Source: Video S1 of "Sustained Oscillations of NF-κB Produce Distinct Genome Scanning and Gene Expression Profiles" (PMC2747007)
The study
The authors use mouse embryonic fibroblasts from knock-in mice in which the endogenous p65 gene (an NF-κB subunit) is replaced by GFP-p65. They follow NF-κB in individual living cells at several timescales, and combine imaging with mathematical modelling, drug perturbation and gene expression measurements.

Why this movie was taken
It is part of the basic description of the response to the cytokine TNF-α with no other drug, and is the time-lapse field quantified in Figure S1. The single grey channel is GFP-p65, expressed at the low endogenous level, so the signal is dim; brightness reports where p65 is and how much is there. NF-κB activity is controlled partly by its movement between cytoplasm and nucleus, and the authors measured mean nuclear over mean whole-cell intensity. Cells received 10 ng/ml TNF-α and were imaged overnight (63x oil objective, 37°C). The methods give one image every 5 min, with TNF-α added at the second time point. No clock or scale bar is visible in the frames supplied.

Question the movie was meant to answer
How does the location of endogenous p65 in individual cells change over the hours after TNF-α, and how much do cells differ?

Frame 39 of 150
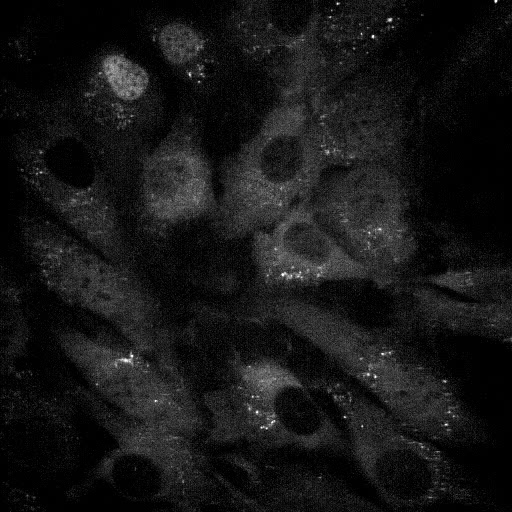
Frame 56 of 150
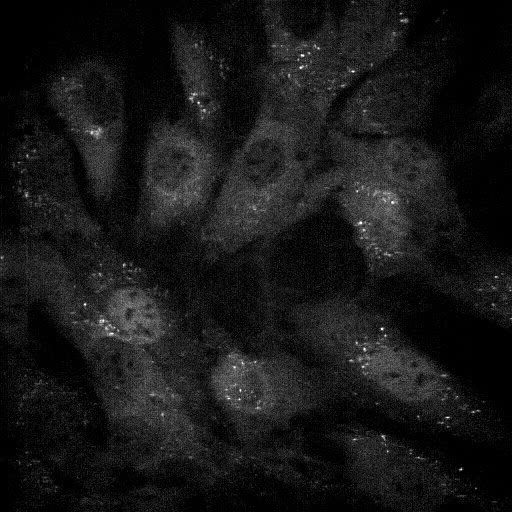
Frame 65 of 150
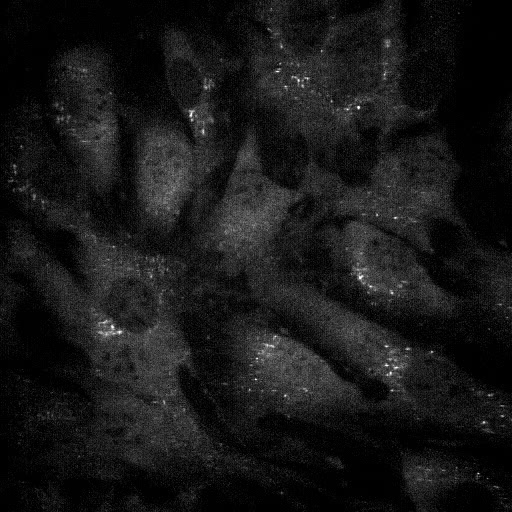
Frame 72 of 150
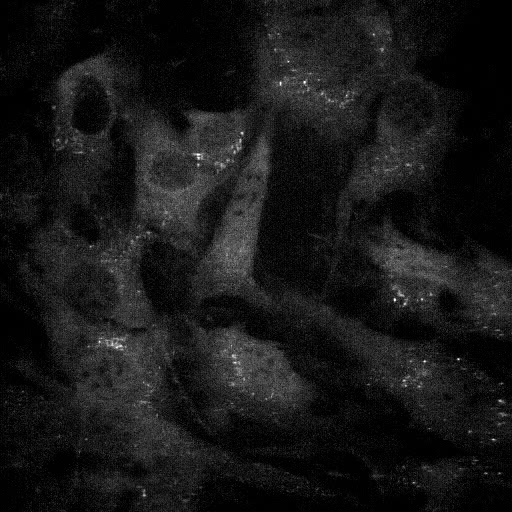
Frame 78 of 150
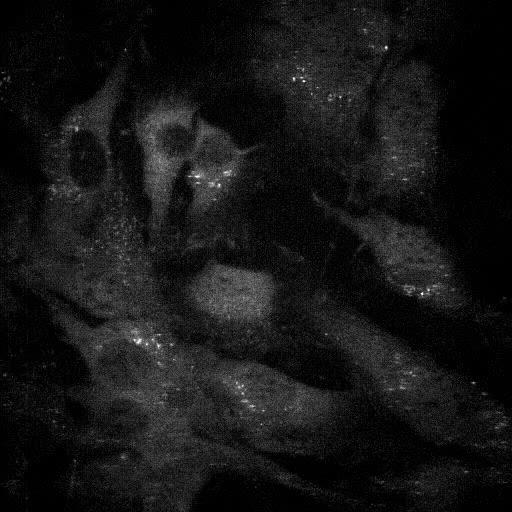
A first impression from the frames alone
Apparent sisters go out of phase through one shortened cycle, then seem to keep a similar period. Seen: both daughters have p65-filled nuclei at frame 39 and both have emptied by 47. At 52 the right one is filled and the left is sharply empty; at 60 the left is filled and the right empty; at 72 they have swapped again. The left peaks near 39 and 60 (about 105 min); the right near 39, 52 and 72 (about 65, then 100 min). Inference: the opposition may come mainly from one early short or weak cycle in the right cell, i.e. a phase slip, rather than from different intrinsic periods. That would favour a transient event, such as a chance IκBα transcription burst or unequal inheritance of a short-lived inhibitor, over lasting differences in rate constants. It rests on a single pair.

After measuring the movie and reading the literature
One sister-cell pair drifts out of step
In 1 of 1 pair of sister cells followed after a division during TNF treatment, NF-κB entered both nuclei together once and then at different times, but one pair over two or three cycles cannot show whether this was a single slip, a lasting difference in speed or ordinary irregularity.

This rests on one division and one sister pair. The tests that would decide the cause, many pairs, matched neighbours and an IκBα reporter, cannot be run here.

A mother cell in the upper left contracts, shows an internal bar and divides at about frames 31-33. As the new nuclei form, p65 enters both within about one frame (36-37). The right daughter empties first (trough 45.4 against 50.2) and refills while the left nucleus is still black. At frames 49-54 the nuclear/cytoplasmic ratio is at most 0.12 in the left and 0.89-1.45 in the right. Around 60 the opposition reverses more mildly. That is far above placement error. The third swap, at 72, is weak: the left is empty but the right nucleus only matches its cytoplasm while that cell overlaps a neighbour. So 2 of 3 claimed oppositions are clear.

The proposed reading, one short cycle followed by similar periods, is not supported. Left peaks fall at 39.7, 60.9 and 88.2; right peaks at 38.0, 51.6, 73.0 and 86.6. Peak lag grows from 1.7 to 9.3 to 15.2 frames, the pattern the first reader said would refute the idea. The matching intervals of about 21 frames come from different times; the left's next is 27 and the right's next 14. Some measurements favour the slip: trough lags change little (4.8, 7.0), trough intervals match (23.4, 21.2), and half-crossing lags are not monotonic (2.1, 8.3, 6.5, 11.3). Matching the last left peak to the right's fourth brings the lag back to 1.6. Slip, lasting period difference and noise cannot be separated.

Three to six frames after separation the left daughter has a larger section and 1.6-2.1 times the GFP. The right's total falls over those frames, so shape or focus contributes. Inheritance of p65 or IκBα is untested. The right's first trough is also deep, so the two did not differ in depth from the start.

Irregular cycles are not special to sisters. One measured neighbour shows weak bumps and then a deep swing, and about seven cells synchronised by TNF are spread by their first emptying (by eye); this is not a matched control.

The paper reports variable periods and excluded dividing cells; Figure S1 was unavailable. The nearest paper, on the same knock-in cells, measured peak intervals and discarded mitotic cells. Sister decorrelation is documented for a synthetic oscillator.

Verdict: real divergence in one sister pair, over-interpreted; a small new example of known heterogeneity.

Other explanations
1. One transient slip, then the same period (first reader), about 0.12. FOR: R's first peak interval is short (13.6); L's first and R's second intervals match (21.2, 21.4); trough intervals match (23.4, 21.2) and trough lag changes little (4.8, 7.0); fall 2 lag dips to 6.5. AGAINST: the matched peak intervals are from different times; L's next is 27.3 and R's next 13.6; peak lag grows to 15.2.
2. Lasting difference in period, L slower, about 0.10. FOR: growing peak lag (1.7, 9.3, 15.2), 4 R peaks against 3 L peaks, L larger in section. AGAINST: R is irregular (13.6, 21.4, 13.6), half-crossing lags are not monotonic, trough lag barely grows.
3. One extra weak cycle in R, bringing the pair back together at 86.6 and 88.2, about 0.05. FOR: the alignment. AGAINST: the dip separating R peaks 3 and 4 is shallow (52, 42, 68 grey levels) and neighbour overlap is worst there.
4. Artefact (focus, thickness, ROI, overlap), about 0.03 for the whole finding. The early opposition is plain in raw frames and far above jitter. It is a real risk for the third cycle and for the size ratio.

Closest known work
Nearest: PMC3942427 (opened by keyword). Same GFP-p65 knock-in MEFs and 10 ng/ml TNF; measures successive peak intervals and discusses heterogeneity; average period about 1.5 h; discards mitotic cells. What is left as new is only that the two traces come from sisters.
PMC4692282 (opened by keyword): sister cells with a synthetic oscillator start nearly identical and decorrelate after division; same idea, different system, about 175 pairs per lineage.
PMC2747007 (source, opened): asynchrony and variable periods; dividing cells excluded.
PMC9277462 (review, opened by keyword): inter-peak timing can vary within one cell.
PMC2848210 (opened by keyword): p65-GFP cells aligned on peak 1 show variable second peak and interval; not sisters.
PMC4869934 (opened by keyword): cell-cycle state alters NF-κB timing; its parent-daughter traces are of E2F-1.
PMC4798970 (opened by keyword): knock-in cells as damped oscillators; no sister data found.
PMC5783698 (not opened, search abstract only): noise-driven mode hopping.
PMC1681500 (tried, not available): not used as evidence.

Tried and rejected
Automatic sizing at frames 31-34 merged the daughters with a neighbour and was replaced by hand polygons. Nuc/cyt after frame 80 was not used because of overlap; later peaks rest on raw nuclear intensity. The R cytoplasm reference is noisy (single outliers such as 1.58 at frame 57). The first timing script returned nothing and was rerun. No sister-versus-neighbour statistic was run: 1 pair, 1 measured neighbour, the rest by eye. Dropped from my earlier draft: 'unequal from birth' (measured later) and a general 'deep slow versus shallow fast' contrast (R's first trough is also deep). Searches for sister NF-κB studies gave no direct match, within open PMC titles and abstracts only.

